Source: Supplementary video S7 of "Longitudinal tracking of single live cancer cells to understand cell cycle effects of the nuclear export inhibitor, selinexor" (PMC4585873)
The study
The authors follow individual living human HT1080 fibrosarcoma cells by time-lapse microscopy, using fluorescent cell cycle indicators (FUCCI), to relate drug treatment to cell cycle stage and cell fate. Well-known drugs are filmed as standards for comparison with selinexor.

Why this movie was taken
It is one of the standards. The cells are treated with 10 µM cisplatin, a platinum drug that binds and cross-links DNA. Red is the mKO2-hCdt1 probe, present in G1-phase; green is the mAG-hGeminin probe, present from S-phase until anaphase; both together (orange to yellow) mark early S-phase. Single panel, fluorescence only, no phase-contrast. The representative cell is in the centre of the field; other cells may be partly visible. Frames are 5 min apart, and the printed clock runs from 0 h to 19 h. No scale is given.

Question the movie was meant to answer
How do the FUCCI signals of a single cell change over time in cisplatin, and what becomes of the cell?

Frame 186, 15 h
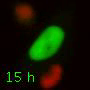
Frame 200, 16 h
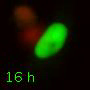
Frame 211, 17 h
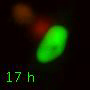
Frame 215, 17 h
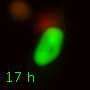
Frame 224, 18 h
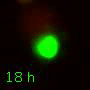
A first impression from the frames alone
Geminin stops accumulating about two and a half hours before an abrupt collapse, with no graded decline between. My earlier measurements show total mAG-hGeminin climbing steadily to about 16 h, then staying level while the nucleus stays sharply bounded, and then collapsing into a compact mass within one five-minute step. Continued synthesis with APC/C off should keep raising the probe. The plateau could mean that protein synthesis fails (stress-induced translational or transcriptional arrest), that slow proteolysis begins, or that synthesis and loss reach an ordinary balance. If it recurs, the plateau would be an early sign of commitment that precedes visible death by hours. Partial saturation of the brightest patch is a caveat, although the typical brightness was flat too.

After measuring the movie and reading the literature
Geminin signal levels off before one cell's death
In one of one filmed cisplatin-treated cancer cells, the green S/G2 marker slowed over hours and was nearly level for the last two to three hours before an abrupt collapse, but neither of two other dying cells shows this at a fixed time before death, so it is not evidence of an early death signal.

A HT1080 cell in 10 µM cisplatin leaves G1, turns green, fills with geminin probe for many hours and dies green. The first reader saw the probe stop accumulating about 2.5 h before an abrupt collapse and suggested an early sign of commitment. That rests on one cell. Two tests it needs cannot be run here: other cisplatin cells aligned to collapse, and cisplatin survivors, of which the paper's curve leaves essentially none after about 19 h (Fig 5a).

The collapse is as described: frame 223 shows an intact oval nucleus and frame 224, five minutes later, a compact mass, followed by bleb-like lobes. The levelling is also seen, but "stops" overstates it. Accumulation runs at about 8,300-8,700 units/h to 12 h, then 7,900, 6,600 and finally 2,500 units/h. In the last 2.5 h the sum rises 1-1.8 %/h; the median is flat or slightly falling, while dimmer pixels still rise. The break lies at 13.3-16 h depending on the mask, and a defocused red neighbour crosses the nucleus just as the plateau begins. Clipping alone is excluded.

The timing does not repeat. Etoposide-treated S6 slows at 9.8 h, seven hours before collapse, and then climbs about 4 %/h in its last 2.5 h. S16's flat stretch is the display ceiling. The paper's cisplatin trace, apparently another cell, rises until a terminal spike (Fig 2b). RO-3306 survivor S5 pauses for two hours and resumes, with partial clipping.

Some evidence goes against calling this simply normal. Untreated S1 keeps rising in its least-clipped pixels up to mitosis, although another untreated cell plots a plateau at about 11.5-13.5 h (Fig 1b). So whether untreated cells level at the same stage is unsettled.

The most economical reading, which is inferred, is a probe approaching balance between synthesis and loss in late S/G2, with death on its own schedule (about 50%). Measurement effects may make the corner (about 25%). Failed synthesis or proteolysis remains possible for this cell (about 20%), because cisplatin adducts block transcription, but no synthesis, caspase or reference signal was filmed. The passages read do not mention a plateau, Supplementary Fig S1f shows only colour fractions, and eight searches found no report of one as a death predictor. This is a single-cell instance of a curve shape the paper already plots.

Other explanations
1) Measurement effects as main cause (about 25%): red neighbour over the nucleus, display gamma, 8-bit video, focus. For: a step at frames 185-194 just before the plateau; break time moves with mask (13.3-16.05 h); lower-quartile pixels still rise while the median is flat, as a compressive display would give. Against: 50% mask levels too, sharpness constant, 1.4% clipping, gain simulation.
2) Failure of synthesis or slow proteolysis as early commitment to death (about 20%). For: cisplatin adducts block transcription (established); near-zero slope before collapse; untreated S1 keeps rising late. Against: n=1, no synthesis or caspase readout; S6 slows 7 h before death and still rises; the Fig 2b cisplatin cell rises from about 0.45 to 0.7 until a terminal spike. Not excluded for this cell.
3) Pure display saturation (about 5%): explains the late flat stretch in S16 (clip 0.28-0.44) and in S5 after 17 h (0.58-0.67 of eroded-mask pixels), but not S7.

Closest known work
- PMC4585873 (source; opened) is nearest: Figs 1b and 2a plot the same kind of green levelling, in one untreated cell before mitosis and one etoposide cell before death. Different drug, mean intensity, no comment. Left as new: only that one cisplatin cell levels about 2.5 h before collapse.
- PMC6304118 (opened, passages): FUCCI-HeLa ratios; bleomycin and camptothecin cause death following G2 arrest. Genotoxic death from green is the same; no plateau-to-death timing in passages read.
- PMC3941548 (opened): geminin trace in an unirradiated HeLa-FUCCI cell (text read, figure not seen), longer G2 after X-rays; no pre-death plateau described.
- PMC9258891 (opened, passages): tracking software; no plateau passage returned.
- PMC3164730 (not opened; abstract): general protein synthesis falls during apoptosis; a lead for rival 2 only.
Eight searches returned no report of a geminin-reporter plateau as a death predictor.

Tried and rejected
Clipping as sole cause: rejected by clip fraction and gain simulation. Focus drift: sharpness flat. Repeated frames: none. Dilated-mask total: neighbours enter it (bump at frames 157-159). Red-excluding mask: its slight fall after frame 216 is not trusted, since it removes nuclear pixels overlapped by red. S4: mask merged neighbours, no claim. Controls by least-clipped pixels, run to answer the first reader's refutation test: S1 untreated keeps rising, which goes against 'all cells plateau'; S5 pauses then resumes, but is clipped after 17 h. So the refutation test is not met by the movies, only partly by Fig 1b. First script failed, rerun as a check.

